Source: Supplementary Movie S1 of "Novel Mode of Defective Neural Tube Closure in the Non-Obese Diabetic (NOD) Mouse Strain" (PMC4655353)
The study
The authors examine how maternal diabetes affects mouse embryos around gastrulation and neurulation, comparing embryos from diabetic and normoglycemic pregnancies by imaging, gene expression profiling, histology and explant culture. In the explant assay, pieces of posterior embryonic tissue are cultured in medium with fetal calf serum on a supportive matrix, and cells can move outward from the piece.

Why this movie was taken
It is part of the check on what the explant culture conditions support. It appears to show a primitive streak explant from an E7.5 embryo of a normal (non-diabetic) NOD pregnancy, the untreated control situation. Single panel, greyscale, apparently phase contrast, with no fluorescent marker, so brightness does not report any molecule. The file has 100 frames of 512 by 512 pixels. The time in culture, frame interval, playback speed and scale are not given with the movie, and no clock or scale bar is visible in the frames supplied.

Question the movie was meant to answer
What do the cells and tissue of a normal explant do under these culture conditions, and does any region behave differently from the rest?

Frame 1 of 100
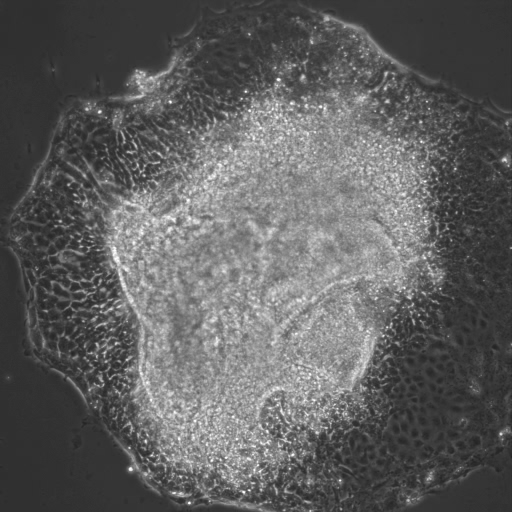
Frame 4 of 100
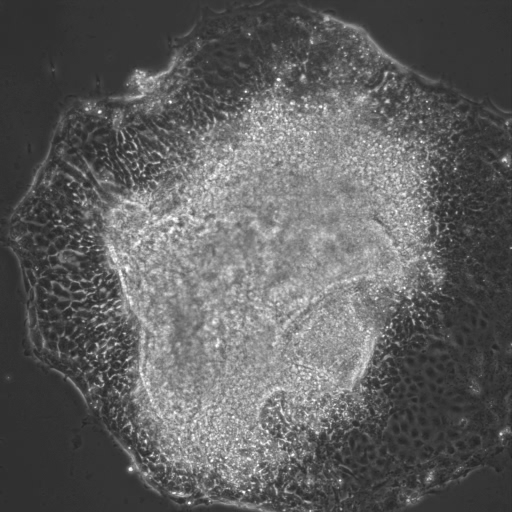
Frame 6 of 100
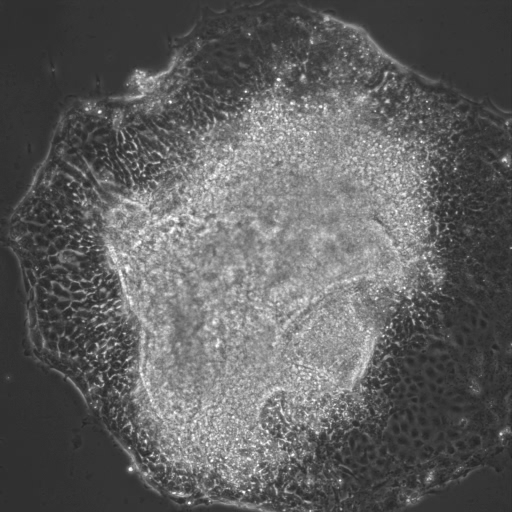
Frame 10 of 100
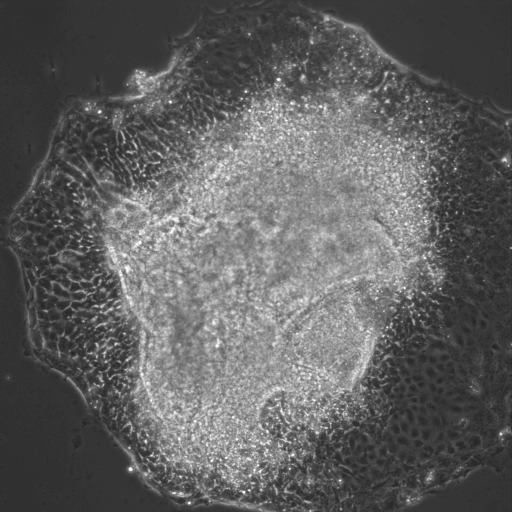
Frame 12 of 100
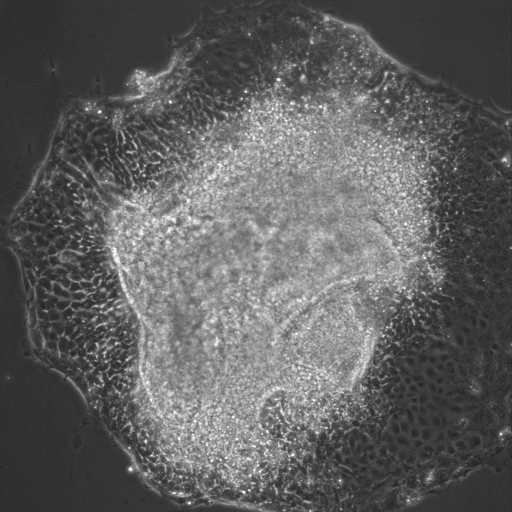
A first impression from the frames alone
A posterior (primitive streak) explant contains a self-paced, beating domain. Seen: the same core tissue shortens and relaxes in nine events (frame 1, then near 12, 24, 36, 47, 58, 70, 81 and 93). It returns to the same texture each time, while the outer margin stays fixed. The kymograph shows evenly spaced beats with a quick onset, a slower release and a longer rest. Known: early mouse cardiomyocytes beat spontaneously, and some cardiac progenitors are still leaving the streak around E7.5. Inference: the explant holds functional, probably cardiac, muscle, although the tissue was taken as streak and the background mentions only outward movement. Its origin is open: late streak cells, mesoderm beside the streak, or a fate permitted by serum and matrix.

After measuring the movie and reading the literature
Mouse streak explant grows a beating patch
A piece of tissue from the rear of one early mouse embryo shows, in culture, a patch that contracts nine times at regular intervals, like early heart muscle; the source paper already reports such patches in 7 of 14 explants.

Three tests that a cardiac claim needs cannot be run here: a cardiac marker, a lineage label, and a blocker or pacing test. What follows rests on one explant, one movie and nine events.

The beating is real. Core tissue beside the strand-bearing corner moves about 3 pixels and returns, nine times, 11.5 frames apart, with 1.4% variation in interval and 0.8% in amplitude. It contracts in about 1.3 frames and releases in about 2.5. In 9 of 9 events one patch converges, tissue on its two sides moves in opposite directions, and core to its right is stretched. The margin moves at most 0.06 pixel. A shaker would move everything together. Blurring a resting frame does not produce the convergence.

Two measurements limit this. Fine detail in the core drops to 0.76 of its resting sharpness at each peak while the margin stays sharp, so the core probably also thickens or moves out of plane. And frames from different cycles resemble each other about as closely as some neighbouring frames, so texture alone cannot exclude a repeated clip; there is no exact copy and the intervals are unequal. Neither removes the contraction.

One refinement of the first reader's account is that the shortening patch is smaller than the moving area; part of the core is towed. An apparent alternation of intervals is best put down to sampling, and timing differences across the tissue are too small and too mixed with towing to call a wave.

The best explanation is early cardiac muscle formed in culture. Beating starts in the embryo at about E8.0, and E7.5 tissue kept for a day is past that. The streak is a known source of heart cells, but troponin-reporter cells are already in lateral plate mesoderm at E7.5, and the explants included mesoderm as well as neural plate and endoderm. Origin stays open. Identity is inferred, since only vimentin, actin and nuclei were stained.

The paper states this finding. The Figure 5 legend cites the video as evidence of cardiac mesoderm through 'rhythmically contractile centers', and Figure 5a circles contracting myocytes. The supplementary Methods count contractile areas in 7 of 14 normal explants at 26 hours; half had none reported. There is no second movie to repeat the test. The background given to the first reader left this statement out. The finding is correct, but it is the published purpose of the movie; only a displacement map of one explant is added.

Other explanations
1. Vibration, pump or stage motion: against, frame shift at most 0.16 px, still margin, opposite-signed motion in 9 of 9 events; under 0.01.
2. Focus oscillation: for, core sharpness drops to 0.76 at peaks; against, margin sharpness unchanged (0.99-1.00) and synthetic blur gives no convergence. It may accompany the contraction but does not produce it; under 0.01 as sole cause.
3. Looped clip: for, texture matches between cycles are about as good as some adjacent frames; against, no exact copy and unequal intervals. About 0.02. It would lower the number of independent beats, not remove the contraction.
4. Smooth-muscle or non-muscle actomyosin pulses: against, 1.4% interval and 0.8% amplitude variation; such pulses are usually slower and less regular (established knowledge). Real time scale unknown; about 0.04.
5. Skeletal muscle: against, too early (established knowledge); about 0.01.
6. Cardiac mesoderm already outside the streak at dissection: a rival on origin only, not excluded; PMC12170898 saw first troponin-reporter cells in lateral plate mesoderm at E7.5.

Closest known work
Nearest: PMC4655353, the source (passages opened): same observation, same interpretation, same movie. Left as new: only a displacement map of one explant.
PMC5059139 (find passages opened): first beats in the mouse cardiac crescent at about E8.0, about 30 then 60 bpm; same kind of event in the intact embryo, with calcium imaging and cTnT.
PMC8158918 (find passages opened): ventricular, outflow and atrial progenitors mapped to streak regions; explains a cardiac source, no beating explant in the passages read.
PMC12170898 (find passages opened): live tracing, first cTnT reporter cells in lateral plate mesoderm at E7.5; leaves adjacent mesoderm possible.
PMC11585638 and PMC9534772 (not opened, listings only): cardiomyocytes in gastruloids; beating heart-like structure in stem-cell embryo models.

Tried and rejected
Alternating beat interval: half-rise times alternate between 11.2-11.4 and 11.6-11.9 frames. Template fitting leaves a smaller irregular variation (11.46, 11.58, 11.35, 11.52, 11.49, 11.37, 11.83). With a period near 11.5 frames the sampling phase alternates; not claimed.
Propagating wave: half-rise is 0.2-0.6 frame later in far core and about 1.1 frame later at the side border; near the frame interval and confounded by towing; not claimed.
Real beat rate: no clock or scale; not given.
Margin outgrowth: none beyond a shared 0.03-0.05 px drift.
My first copy test compared whole-frame MSE and overstated the contrast; the matched-region test overlaps, so it is now listed as a limit.

